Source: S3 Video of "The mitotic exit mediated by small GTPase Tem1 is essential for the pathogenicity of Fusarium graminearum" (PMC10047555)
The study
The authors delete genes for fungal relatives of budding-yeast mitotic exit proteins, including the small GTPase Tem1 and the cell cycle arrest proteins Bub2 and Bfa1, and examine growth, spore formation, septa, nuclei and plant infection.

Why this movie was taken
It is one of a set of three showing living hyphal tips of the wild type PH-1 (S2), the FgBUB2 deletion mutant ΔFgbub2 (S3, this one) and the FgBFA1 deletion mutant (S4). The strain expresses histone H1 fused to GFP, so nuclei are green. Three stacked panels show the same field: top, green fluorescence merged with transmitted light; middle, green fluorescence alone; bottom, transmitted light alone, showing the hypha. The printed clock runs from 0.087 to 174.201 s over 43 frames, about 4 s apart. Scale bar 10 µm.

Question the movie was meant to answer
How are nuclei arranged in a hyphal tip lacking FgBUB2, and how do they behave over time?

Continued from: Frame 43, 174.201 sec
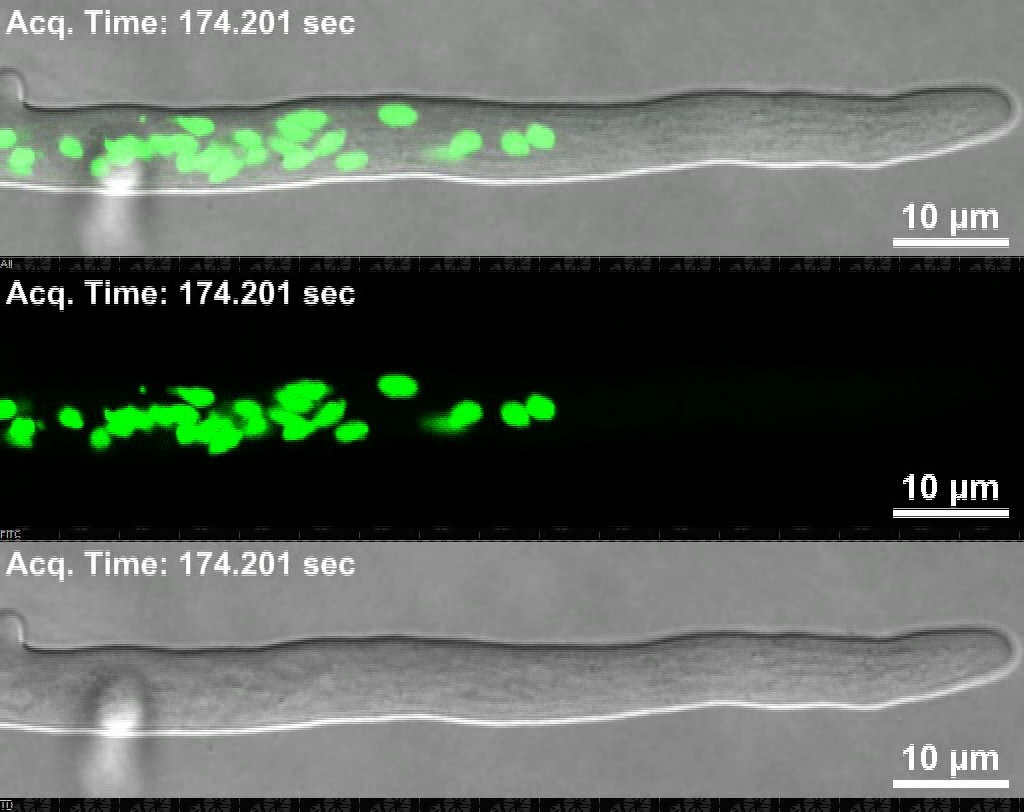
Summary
The ΔFgbub2 hypha grows by adding wall at its apex, while many nuclei are carried forward in the shared cytoplasm behind it. From 0 to 174 s the apex advances about 11.5 µm, close to 4 µm/min, and the older walls keep their shape. From about 50 s the tip veers to one side by roughly 10°, leaving a shallow bend in the newest wall. Histone H1-GFP shows over twenty nuclei, most crowded together at the rear, with a few spaced out in front.

The nuclei drift tipward but at different speeds: the leading one gains about 7 µm, the faint one about 8 µm and the wall-side one about 5.5 µm. Individual nuclei stall, resume and sometimes slip back, notably at 54-71 s, 75-95 s, 116-137 s and 158-174 s. Bulk flow probably supplies part of the shared drift, and microtubule forces probably add the individual movements; neither is labelled. Because the tip outpaces the leading nucleus through most of the movie, the nucleus-free zone grows from about 36 to 40 µm. The crowd loosens in places as nuclei slide past one another. No nucleus visibly divides.

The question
The movie answers it for this hypha. In this ΔFgbub2 tip, nuclei are unevenly arranged: a dense, overlapping crowd lies behind a few separate nuclei, followed by a long nucleus-free apex (0.087 and 174.201 s). The behaviour is clear: nuclei move tipward, individually and intermittently, rearranging without visible division (compare 50.005, 95.466 and 137.028 s). Neither tip growth nor nuclear movement therefore requires FgBub2 in this hypha.

The companion movies put this in context. The wild-type hypha (S2) has about six or seven nuclei in view, single or in pairs, and its H1-GFP area per length behind the leading nucleus is less than half of that here. The ΔFgbfa1 hypha (S4) is also crowded, at an intermediate level, as expected if the two proteins act together. A long nucleus-free apex (about 42-43 µm) and individually moving, pointed nuclei also occur in the wild type, so those are not mutant features. With one hypha per strain, the crowding is consistent with extra nuclei after losing FgBub2, but does not prove it or show whether mitotic timing changed. Three minutes may simply miss mitosis, and overlap in depth prevents an exact count.

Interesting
1. Neighbouring nuclei move independently, and one carries a rear tail when stalled, then a front point when advancing. This could mean opposing microtubule pulls on its spindle pole body. Wild-type nuclei in S2 also draw out long forward points, so this is probably ordinary nuclear transport rather than an effect of the deletion. I am confident of the unequal motion, only moderately of the mechanism. Tubulin and pole-body markers, brief microtubule depolymerization and a cytoplasmic flow tracer would test it.

2. An H1-GFP speck persists from about 17 s and moves about 4.5 µm forward between 50 and 174 s; a second, fainter one becomes distinct near the end. They could be micronuclei from faulty chromosome segregation, or histone aggregates. I am fairly sure the first is a separate body, unsure what it is. DNA and nuclear-envelope markers would identify it; counting specks in wild type and mutant would test a link to FgBub2.

3. The nucleus-free zone lengthens by 4-5 µm. In S2 it stays within about 42-44 µm, but that tip slows as it is filmed. Nuclear positioning may be only loosely coupled to growth, with later catch-up, or nuclei may lag when the tip is fast. I am sure of the lengthening here, unsure that it is typical. Longer recordings of both strains would distinguish these.

